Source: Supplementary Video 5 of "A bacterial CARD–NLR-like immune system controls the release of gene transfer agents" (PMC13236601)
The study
The authors work on the bacterium Caulobacter crescentus, whose genome encodes gene transfer agents (GTAs), domesticated phage-like particles that package host DNA. GTA production is normally off in the laboratory; deleting the repressor gene rogA turns it on. They test what a three-gene operon, lypABC, does in GTA-producing cells.

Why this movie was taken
It is the second example time-lapse of the ΔrogA ΔlypABC double mutant, to follow the fate of single cells. The strain carries mNeonGreen (mNG) driven by the promoter of the core GTA gene cluster (PgtaT), so mNG reports GTA cluster activation. Propidium iodide (PI) in the pad is a DNA stain that enters only membrane-compromised cells. Both are overlaid on phase contrast; the paper does not state the display colours, but mNG is probably green and PI magenta. Single panel, cells on an agarose pad of spent medium at 30 °C, one frame every 10 min, printed clock 0 to 840 min. Scale bar probably 2 µm, as in the matching figure.

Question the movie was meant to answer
In GTA-on cells without lypABC, how do the mNG signal, the PI signal and the cells' shape and phase appearance change over time, if at all?

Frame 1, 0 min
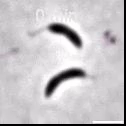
Two *Caulobacter* cells lie on the pad as intact stalked cells, with the GTA cluster not yet detectably on. Each is a smooth crescent, the curvature that the filament protein crescentin imposes, and each carries a thin stalk at one pole. The upper cell narrows slightly near its middle, so it may be preparing to divide into a stalked and a swarmer cell.

Their genome holds the genes for phage-like particles that package pieces of host DNA. RogA normally represses this programme. Without RogA, some cells can activate the cluster, and PgtaT then drives mNG. In known GTA systems, producer cells must break open to release particles, so activation commits a cell to dying. These cells also lack lypABC, and the experiment asks what happens to a cell that turns GTA on without that operon.

At the start, both cell bodies are evenly phase-dark, as expected of a dense, retained cytoplasm. Neither shows visible mNG, so reporter protein has not accumulated to a detectable level. Neither shows PI, so their envelopes still exclude the dye. The faintly PI-tinged specks nearby are possibly remnants of cells that died earlier, though this frame cannot establish that.

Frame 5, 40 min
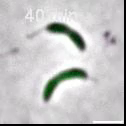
Both cells have switched on the GTA cluster while still growing, and they did so almost together. mNG is barely detectable in the first 20 min, clear by 30 min and much stronger by 40 min, with the lower cell ahead. Because mNG must be translated and fold before it shines, PgtaT probably fired somewhat earlier. The near-synchrony may reflect shared conditions on the spent-medium pad or a common history, but two cells cannot settle this. The reporter fills most of each body, as expected of a soluble cytoplasmic protein.

Activation has not yet halted growth: both cells lengthen by about 15% in 40 min, so wall synthesis and metabolism are still running while the GTA genes are read. Both also narrow near midcell, the upper cell more clearly, supporting the earlier suggestion of division, though no separation is visible. Neither cell body gains PI, and both keep sharp outlines, so their envelopes still hold. The paler interiors are mainly added mNG signal, not evidence that cytoplasm is being lost.

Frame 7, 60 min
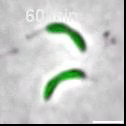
The lower cell abruptly shortens while the GTA cluster is strongly on: after growing until 50 min, it loses about 9% of its length by 60 min at unchanged width. Its neighbour keeps its length over the same 10 min, so this is an event in one cell. Growth cannot run backwards, so the stretched envelope has probably recoiled because turgor fell. In *E. coli*, removing turgor lets the wall relax by about 10% (PMC8418109). A small ion-leaking lesion in the inner membrane could do this, but nothing here reports turgor or membrane potential.

The cell does not burst. Its mNG rises through the shortening, partly because the same protein now sits in less volume and partly because the total still increases. The body stays dense and sharply outlined, without PI, so any lesion is too small or too selective to pass the dye or mNG visibly. The dimmer stalked pole may only reflect channel misalignment.

The upper cell goes from weak to bright and lengthens by only about 3%, slower than before. It is probably following the same course slightly later. mNG dips at its waist, where there is less cytoplasm; division has not separated the two halves.

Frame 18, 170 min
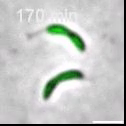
The upper cell now goes through the same abrupt shortening as the lower one, and in both cells reporter accumulation ends at about that point. The lower cell finishes shrinking by 70 min, some 12% below its longest, and its mNG peaks near 80 min. The upper cell keeps growing, by about 10%, until 90 min, then loses about 10% of its length by 100 min. Its mNG peaks at 100 to 110 min, but the brightening at 100 min is mostly concentration into less volume: the total hardly changes. The similar course, offset by about 40 min, suggests an internal step of the GTA programme, probably loss of turgor, after which growth and synthesis stop.

In the study's ΔrogA movies, where lypABC is present, one cell shortens by about 11% just before its mNG vanishes, and all four tracked cells lose mNG and phase density abruptly at 90 to 130 min. Here the cells stop at the shrunken stage. Both stay phase-dark, crescent-shaped and free of visible PI.

mNG then fades smoothly, by about 45% in the lower cell and a quarter to a third in the upper by 170 min. With no growth to dilute it, bleaching or slow proteolysis with little new synthesis is likely. After the shortening, the upper cell's waist sharpens into an mNG-poor gap. Loss of turgor can speed constriction in *E. coli* (PMC8418109), but the halves stay joined, so division has perhaps stalled late.

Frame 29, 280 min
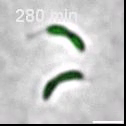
Both cells remain intact but inactive in growth while their reporter pool slowly runs down. mNG falls gradually through the interval in both: the lower cell is now only faintly fluorescent, and the upper is clearly dimmer but still ahead of it. Sudden lysis would empty a cell between one frame and the next, so this smooth fade fits low PgtaT output combined with bleaching or slow proteolysis. Fading mNG does not mean that GTA proteins or any particles already made have disappeared.

The upper cell's stalked half loses its lead, leaving the two halves about equally bright on either side of a sharper, mNG-poor waist. Separate cytoplasms remain plausible, but the halves do not part, which strengthens the case for stalled division.

Neither body shows convincing PI, swelling or loss of its crescent shape, and both look dense and phase-dark as the overlay weakens. More than three hours after strong activation, neither cell has lysed; whether they remain metabolically viable is not shown.

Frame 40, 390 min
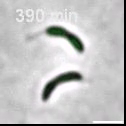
The GTA reporter pool keeps running down inside intact, non-growing cells. mNG fades smoothly in both: the lower cell is now close to undetectable, and the upper is clearly dimmer but still ahead. There is no second rise, so any remaining PgtaT output is too low to replace what bleaching or slow proteolysis removes. The upper cell's two halves fade roughly in parallel, suggesting that both lose reporter in the same way. They remain joined at the mNG-poor waist with no further separation, in keeping with stalled division.

Both bodies stay phase-dark, curved and sharply outlined, without convincing PI, and neither regains the length it lost. Loss of mNG has therefore not been accompanied by loss of dense cytoplasm, which again argues against leakage. Nearly six hours after activation became visible, neither cell has lysed. The study's ΔrogA cells that keep lypABC all became pale and lost mNG by about 130 min, so the comparison supports a role for lypABC in the final lysis, although only a few cells are shown for each strain.

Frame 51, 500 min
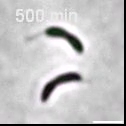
Both cells keep their dense cytoplasm while the last of the GTA reporter runs down. mNG continues its smooth fade: the lower cell has almost none left by 500 min, and the upper keeps a weak signal in both halves. The fade never jumps, so it still fits bleaching or slow proteolysis with little new PgtaT output.

From about 460 to 480 min, the lower cell body takes on a very faint tint in the PI channel, but this is not evidence of dye entry. The PI-channel signal itself stays flat over the interval; the tint emerges because fading mNG uncovers a weak background that was already there. A similar tint lies in the halo and at the upper cell's mNG-poor waist. Strong DNA staining, expected once an envelope fails, is absent, so the inner membrane still excludes PI hours after the abrupt shortening.

Neither cell swells, pales or loses its curvature, and the upper cell's halves remain joined. About 7.5 hours after activation became visible, there is still no lysis; dormancy and death without rupture both remain possible.

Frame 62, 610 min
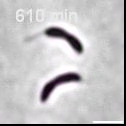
The GTA reporter has almost run down in both cells, and a first, very slight rise in PI appears in the two of them together. The upper cell's last mNG fades evenly from both halves and is barely detectable by 590 to 610 min. Because its body stays dense and sharply outlined, bleaching or slow proteolysis still explains the loss better than leakage.

The lower cell's faint PI-channel tint seems to deepen along the whole body, and a weaker tint appears in the upper cell by 590 to 610 min. Most of this is still unmasking by the last loss of mNG: the PI-channel signal stays flat until about 560 min, then creeps up slightly and equally in both cells. The lower cell looks ahead only because it has less mNG left to mask the tint. The small shared rise could be slow dye entry in both, or rising background or autofluorescence; it is too weak to tell.

Neither cell swells, pales or loses its curvature, and the upper cell's halves remain joined. If PI is entering, the envelope is becoming only slightly permeable while the wall holds.

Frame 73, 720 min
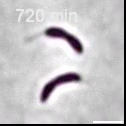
Both cells probably begin to admit a little PI while keeping their shape and contents, though the signal is still too weak to prove it. The PI-channel signal rises slowly, and by nearly the same amount, in the two cells from 610 to 720 min. The upper cell's tint appears to catch up with the lower cell's because it is losing its last trace of mNG, not because its envelope is failing faster. Two cells that shortened about 40 min apart now change in step, so a shared cause is likelier than a clock started by each cell's own GTA activation. Starvation, light exposure, dye building up or a rising background would all fit.

A burst would normally give rapid, strong DNA staining and loss of phase density. Instead, both bodies stay dense, curved and unswollen, and the upper cell's halves remain joined. A slow permeability increase in dying or de-energised cells is a reasonable guess; rupture still has not occurred more than 11 hours after activation became visible.

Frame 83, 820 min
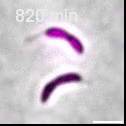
The upper cell's membrane barrier has now failed: PI floods in and stains DNA that is still held inside the body. Until 800 min the two cells' faint PI signals climb together, a little faster after about 740 min. Then only the upper cell departs, its PI rising roughly threefold between 800 and 820 min. The mNG trace is too small to be masking anything, and its neighbour shows no such jump, so this is real dye entry in one cell, about 13 hours after activation became visible and 12 hours after its abrupt shortening. The inner membrane has probably become freely permeable, as in a dead cell, while the wall keeps the crescent outline, waist and stalk.

This is not the bursting expected of lysis: the body does not swell, shorten, fragment or fade to a ghost. It remains as phase-dark beneath the PI signal as before, so most of the dense cytoplasm is still inside.

Both halves brighten together, the stalked half slightly ahead, with less signal at the waist. They may share a cytoplasm after all, or have failed separately within 20 min. The lower cell's tint deepens only gradually, although it activated GTA and shortened first, so the order of activation does not set the order of membrane failure here.

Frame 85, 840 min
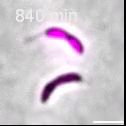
The upper cell keeps taking up PI within an unbroken body, so its death is still without lysis as the movie ends. PI rises again at 830 and 840 min, in step in both halves. The membrane failure I called a flood is therefore better read as progressive dye entry and DNA binding over at least 30 min. A sudden large hole would probably let staining level off sooner. The waist stays PI-poor, which fits two chromosomes already segregated into the halves of a stalled divider, as well as less cytoplasm there. The bright edge along the inner curve is probably channel offset.

The wall still holds the crescent, waist and stalk, with no swelling or ghost, and the body stays phase-dark beneath the PI. The lower cell hardly changes: dense, curved and only faintly PI-positive, so whether its membrane has failed remains open.

Over 14 h, both cells pulsed GTA expression, abruptly shortened and stopped growing without bursting, and one became clearly permeable only some 12 h later. The study's ΔrogA cells, which keep lypABC, lost mNG and phase density abruptly by about 130 min. That comparison supports a role for lypABC in turning a dying, shrunken cell into a lysed one, from a few cells per strain.

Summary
In *Caulobacter*, RogA normally silences the GTA cluster. Without it, cells can make particles that leave only when the producer dies. Here both cells activated the cluster almost together, with mNG clear by 30 min, and at first kept growing. Each then abruptly lost about 10% of its length, the lower cell mainly between 50 and 60 min and the upper between 90 and 100 min. Growth ended and mNG stopped accumulating at about that time, peaking near 80 and 100 to 110 min. Loss of turgor is the likely cause. The upper cell's waist sharpened, but its division stalled. mNG then faded smoothly to barely detectable by about 610 min, while both bodies stayed dense and curved. PgtaT output had therefore probably fallen below bleaching or slow proteolysis.

A slight rise in PI began in both cells after about 560 min and climbed in step until 800 min; the earlier tint in the lower cell was only unmasked by fading mNG. The upper cell alone then became strongly PI-positive, still rising at 840 min within an intact, phase-dark body. Neither cell burst, so the wall outlasted the membrane barrier in at least one.

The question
The movie answers the descriptive question clearly for these two cells. mNG rises from none (0 min) to a peak at 80 to 110 min, falls (170 and 390 min), and is nearly gone by about 610 min. PI is absent while mNG is high, faint at 720 min, and strong only in the upper cell at 820 to 840 min. Shape changes mainly early: about 17% growth in the lower cell and 30% in the upper, then a sudden 10 to 12% shortening and a sharper waist in the upper. Neither cell swells, fragments or becomes a ghost, and phase density persists to the end. By contrast, the four cells in the study's ΔrogA movies abruptly lose mNG and phase density at 90 to 130 min. In the first ΔrogA ΔlypABC example the cell also shortens by about 11%, at 120 min, stays dense and becomes strongly PI-positive from about 560 min. Together they support lypABC acting late, in lysis itself, with few cells per strain.

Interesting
First, each cell shrank suddenly and survived as a dense body. One ΔrogA cell shrank similarly just before lysing, so turgor loss may be a step that does not need lypABC, with lypABC then breaking the envelope. PI exclusion means any early membrane lesion is small. I am confident of the shrinkage, less of its cause. A membrane-potential dye, a separate membrane label and osmotic shocks of known size would test this; GTA-off cells and mutants lacking the GTA cluster would show whether the programme triggers it.

Second, mNG disappeared without growth or visible lysis. The cell may shut down PgtaT and degrade the reporter, or illumination may bleach it. The loss is certain, the mechanism is not. Varying the exposure interval, blocking translation and removing candidate proteases would separate these.

Third, strong PI entry came about 12 h after the upper cell shrank, had not come in the lower cell, which shrank first, and came about 7 h after shrinkage in the other example. Final permeability may reflect starvation, dye or light damage rather than a GTA timer. This is tentative with three cells; many lineages and GTA-off controls would test it.

